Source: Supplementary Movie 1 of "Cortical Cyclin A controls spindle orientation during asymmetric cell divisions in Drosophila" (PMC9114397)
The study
The authors film sensory organ precursor (pI) cells in the epithelium of living Drosophila pupae. These cells divide asymmetrically within the plane of the tissue. The authors ask how cell cycle progression, planar cell polarity and mitotic spindle orientation are coordinated, looking at the mitotic cyclin, Cyclin A (CycA).

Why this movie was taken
It is the basic live description of CycA in a control pI cell at 16-17 h after pupal formation. Genotype pneurD-H2B::RFP; CycA::eGFP, where eGFP is knocked into the CycA gene. H2B-RFP, shown in blue, marks the chromatin of sensory cells. The CycA::eGFP signal was split by depth and artificially coloured: apical CycA green, basal CycA red. Single panel, dorsal view, stated posterior to the right. Each frame combines a z-stack of sections 1 µm apart; the movie description gives one frame every 2 min (the general methods say 3 min). No printed clock; scale not stated.

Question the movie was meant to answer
Where is CycA in the pI cell, apically and basally, and does this change over the course of division?

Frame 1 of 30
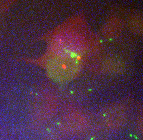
The cell at the centre is a sensory organ precursor (pI) in the pupal notum, which divides within the epithelial plane, along the anterior-posterior axis, into unlike daughters, pIIa and pIIb. From other work, planar polarity places Frizzled and Dishevelled at the posterior apical cortex and Van Gogh and Prickle anteriorly; this axis biases fate determinants such as Numb to the anterior and helps orient the spindle. CycA, with Cdk1, drives mitotic entry and is normally mostly cytoplasmic in G2, then degraded during mitosis. Endogenously tagged CycA can show whether this cyclin is also placed where polarity information lies.

The pI cell is probably still in G2 or very early prophase: H2B-RFP is faint and diffuse, with no condensed chromosomes. CycA fills the cell more strongly than its neighbours, with its apical and basal pools offset, as if the cell body were tilted. Apical CycA is also concentrated in an elongated patch along the posterior side of the apical domain, suggesting a cortical pool already aligned with planar polarity. Two compact, deeper CycA spots, one beside this patch and one more central, could be centrosomes, as could the small apical spots, some paired, in the surrounding epithelium; no centrosome marker confirms this.

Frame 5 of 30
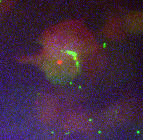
The pI cell is preparing to divide, keeping its CycA while organising an apical pool into a clearer posterior crescent. Over about 8 min, the compact patch spreads into a curved band with a side arm along the posterior apical margin, as expected for CycA held at the cortex rather than in a single organelle. Frizzled and Dishevelled are known to occupy this side, so planar polarity probably recruits or retains CycA there, though neither is labelled.

The cell body also rounds at its broad end while keeping a thin anterior process, consistent with early mitotic rounding. Diffuse CycA persists and H2B-RFP shows no condensed chromosomes, so late G2 or early prophase remains likely.

The deep spot beside the patch leaves the basal sections within about 2 min. It probably rises and merges with the crescent, where an apical dot separates from the patch and a weak basal trace returns by the end, but the spot cannot be followed continuously. The other spot stays basal and drifts slightly anteriorly. This mobility supports the centrosome reading, but a spindle axis cannot yet be read.

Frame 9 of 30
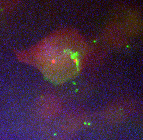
The pI cell appears to be setting up its division axis while still holding its CycA. The two CycA spots now lie farther apart, the anterior one having moved anteriorly and the posterior one staying beside the crescent, and the line joining them runs close to the anterior-posterior axis. This updates the earlier view that no axis could be read, and it strengthens the centrosome interpretation: separating centrosomes would carry CycA-Cdk1 to the future spindle poles.

The posterior spot also passes from the apical into the basal sections, so both now lie deeper and at more similar levels. The crescent remains apical, showing that the cortical and spot-like pools are distinct. Its persistence as a clumpy band suggests stable anchoring, probably through posterior polarity proteins, which could also help align the spindle.

The thin anterior process broadens into a taper, consistent with ongoing shape change before division. H2B-RFP is still diffuse and cytoplasmic CycA persists, so the cell is probably in late G2 or prophase.

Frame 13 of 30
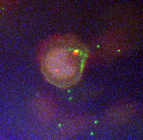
The pI cell is now moving into prophase, with CycA accumulating in its nucleus. From about 20 min, CycA that was spread through the cell body forms a brighter round domain overlapping the H2B-RFP signal, with a dimmer cytoplasmic rim, and by 24 min the nucleus is about twice as bright as the rim. In other cells, nuclear import of CycA-Cdk1 accompanies mitotic entry. The domain's clear limits suggest the nuclear envelope is still largely intact, and no condensed chromosomes are resolved.

The anterior process retracts within the first few minutes and the cell becomes nearly round, probably through cortical actomyosin tension and loosened basal adhesion. The nucleus moves from one side toward the cell centre. The apical posterior crescent first extends farther along the posterior margin, just as nuclear CycA begins to rise, and then thins into a smoother arc, loses its clumps and weakens; CycA may be spreading or leaving the cortex.

The putative centrosomes move progressively until their line is about 45° from the anterior-posterior axis, so the near-alignment noted earlier was transient, not a settled division axis. The posterior spot, larger and spanning apical and basal sections, stays beside the crescent, consistent with centrosome maturation or overlap with cortical CycA.

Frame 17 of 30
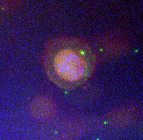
The pI cell is going deeper into prophase, with CycA building up in the nucleus as its cortical pool is lost. Nuclear CycA rises steadily and its edge sharpens against a dimming cytoplasm, reaching more than three times the rim level, so import probably continues and the envelope is still largely intact. H2B-RFP strengthens and becomes uneven, breaking into lobes and thick strands inside the nucleus, so chromatin is visibly condensing although single chromosomes are not resolved.

The posterior crescent persists as a thin arc, then drops quickly to a faint remnant by the end. CycA summed over the whole cell does not fall, so release or redistribution from the cortex and cytoplasm fits better than degradation, though transfer of the crescent pool into the nucleus is only a guess.

The putative centrosomes flank the nucleus, still oblique to the anterior-posterior axis. The posterior CycA spot becomes mainly apical, leaving a weaker basal part beside the nucleus, while the anterior one stays basal. This could be a centrosome climbing, or a bright apical remnant of the crescent lying over a dimmer centrosome. In other pI work, Frizzled/Dishevelled recruit Mud apically at the posterior and Pins recruits it basally at the anterior, giving a slight spindle tilt (PMC12084343), so polarity cues may already be acting.

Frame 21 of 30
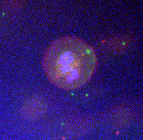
The pI cell breaks down its nuclear envelope and enters prometaphase. Chromatin marked by H2B-RFP first condenses into thick clumps while nuclear CycA reaches its peak, more than four times the cytoplasmic level, in a sharply bounded nucleus. Then, over about two frames (4 min), that boundary softens and is lost: nuclear CycA drops and cytoplasmic CycA rises, but mixing is incomplete, and a cloud around the chromosomes is still more than twice as bright as the cell periphery. Total CycA in the cell falls by only about a tenth from its peak, so escape into the cytoplasm explains most of the nuclear loss. CycA destruction, which in other cells begins in prometaphase, may be starting.

The cell becomes almost perfectly round, as expected with full mitotic rounding. The anterior spot stays basal. On the posterior side, the bright apical CycA spot moves outward to the posterior apical cortex and turns fainter and more diffuse, while a weak deeper spot remains between it and the chromosomes; either could mark the posterior centrosome. The chromosomes lie in an elongated mass roughly across the line from the anterior spot to this posterior pair, supporting these as spindle poles, and with either choice the axis is about 40° from the anterior-posterior axis. A faint posterior arc of cortical CycA persists, so its earlier loss was incomplete.

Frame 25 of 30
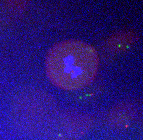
The pI cell is now destroying its CycA while its chromosomes are still together. CycA first finishes spreading from the chromosome region, then the whole cell dims, losing about two fifths of its signal over about 8 min. A clear haze with a thin basal rim remains, so destruction is under way but not complete. Mixing cannot explain a fall in the whole-cell total, and the steady haze of other neighbours argues against bleaching, so degradation is the likely cause. In Drosophila mitotic cells, CycA is degraded from prometaphase, before Cyclin B (PMC11152073).

A few small basal CycA spots stand out on the chromosome mass for about 4–6 min and then fade. They may be centromeres, where CycA is known to sit in Drosophila cells (PMC3093364), but no centromere marker confirms this.

The anterior basal spot moves outward, blurs and fades, and the posterior CycA spreads into a patch against the posterior apical cortex, leaving only a trace; the cortical arc is also lost. Before fading, both still marked an oblique axis.

H2B-RFP-marked chromosomes compact into a denser, kinked mass across that axis, suggesting late prometaphase or approaching metaphase, with no sister separation yet. A neighbour without detectable H2B-RFP, probably an epithelial cell, also goes through mitotic entry: its compact, round CycA domain disperses into a broad haze at the start of this interval. It shows no apical crescent.

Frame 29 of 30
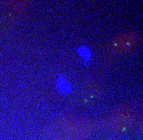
The pI cell completes CycA destruction and then separates its sister chromatids. CycA now falls fastest, roughly halving in each 2 min frame. About a quarter of the level at the start of this interval is left when the H2B-RFP-marked chromosomes straighten from a kinked mass into a compact metaphase-like plate, and about a tenth when the plate splits into two parallel sets. Most neighbours keep their CycA haze and mobile spots, so this is regulated loss rather than bleaching. It is not unique to the pI cell: the neighbour whose nuclear CycA dispersed earlier also loses its haze, probably as it goes through its own mitosis.

The chromatid sets move from about a plate-length apart to twice that distance over the next frame and become more compact, indicating mid to late anaphase. In other Drosophila cells, stabilised CycA delays anaphase (PMC11152073), so its early removal probably helps permit separation; securin and Cyclin B destruction, not visible here, would trigger it.

The sets move obliquely to the anterior-posterior axis, at about 55°, and the posterior set ends close to where the posterior apical CycA patch lay. CycA may therefore help set the axis earlier, but no visible cortical pool remains during segregation. Without CycA outlining the cell, cytokinesis cannot be judged.

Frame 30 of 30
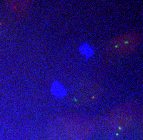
The pI cell carries its two chromatid sets farther apart, in late anaphase or early telophase. The distance between the centres of the H2B-RFP masses grows by about a quarter in 2 min, half the gain of the previous frame, so segregation is slowing. The masses are already well clear of each other, so spindle elongation (anaphase B) probably drives much of this, although no spindle marker shows it. The posterior set draws in most of its trailing tail, consistent with chromosome arms catching up. Both sets are still dense, with no clear decondensation.

The separation axis keeps the same oblique angle to the anterior-posterior axis, so the division follows the orientation set earlier, with no late correction.

CycA does not return to the cortex, spindle poles or chromatin, as expected while APC/C stays active. Several nearby cells keep their haze and spots, and one close pair now lies farther apart, with one spot deeper, so CycA remains detectable there. The visible apical-posterior CycA pool therefore belongs to the phases before anaphase; pIIa and pIIb identities cannot be read here.

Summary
The pI cell places CycA in several pools, moves it into the nucleus, then destroys it as its chromatids separate (times assume 2 min per frame). From 0 to 16 min, probably late G2 or early prophase, CycA fills the cell body, marks two probable centrosomes and forms an apical posterior crescent. Planar polarity proteins, unlabelled here, probably hold this crescent. From about 20 min the cell rounds and CycA accumulates in the nucleus, just as the crescent reaches its greatest extent. Nuclear CycA then rises to a peak at about 36 min while the crescent shrinks to a remnant and chromatin condenses. Between 36 and 40 min the nuclear envelope breaks down and CycA starts to mix through the cell, still concentrated around the chromosomes at 40 min. Whole-cell CycA then falls: about half of its peak is left at 48 min, and after that it roughly halves every 2 min, probably through APC/C-driven degradation. The chromosomes form a compact plate at 52 min and the chromatids split by 54 min, when CycA is nearly undetectable. At 58 min the two sets are farther apart, along an axis about 55° from the anterior-posterior axis.

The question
CycA is both apical and basal, and its distribution changes strongly. Before prophase, apical CycA includes diffuse signal and a posterior crescent (frames 1–9). Basal CycA is mainly cytoplasmic plus the probable centrosomes, which can change depth. In prophase, CycA becomes mainly nuclear across both depth ranges, while the posterior spot is mostly apical and the anterior one basal (frame 17). It escapes the nucleus at envelope breakdown (frames 20–22), leaves small basal spots on the chromosomes (frames 23–25) and a posterior apical trace (frame 25), and is undetectable by frame 30. The movie answers the location and timing clearly for this one cell, but only partly identifies the structures: no centrosome or polarity marker is present, and depth is split into just two classes.

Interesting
1. The line between the CycA spots runs near the anterior-posterior axis at 16 min, tilts to about 40° by 32 min, and the final separation is steeper still, toward the crescent's side. In other work, 71% of wild-type pI cells divide within 30° of the anterior-posterior axis (PMC12084343), so this one is unusually oblique unless the movie's axis is only approximate. The spindle may follow local polarity rather than the tissue axis. Confidence is moderate. Label centrosomes and Frizzled or Dishevelled, and compare angles in many cells, including polarity mutants; this would also show whether the late posterior apical spot is a centrosome or a remnant of the crescent.

2. The crescent fades while nuclear CycA rises, before overall CycA falls. The cortex could release CycA for nuclear import, or simply stop retaining it; the cytoplasm also dims, so it probably supplies much of the nuclear pool. Confidence is high for the timing, low for transfer. Photoconvert cortical CycA and follow it, or block import.

3. A neighbour without detectable H2B-RFP, probably an epithelial cell, gathers CycA in its nucleus, disperses it at about 42 min and then loses it, with no visible crescent. Nuclear entry and destruction may therefore be general, and the crescent special to the pI cell. Other neighbours keep their haze and small, often paired, mobile CycA spots, which could be centrosomes of cells in G2. Confidence is moderate. Co-image a centrosome marker and a cell cycle reporter, and follow many dividing epithelial cells.

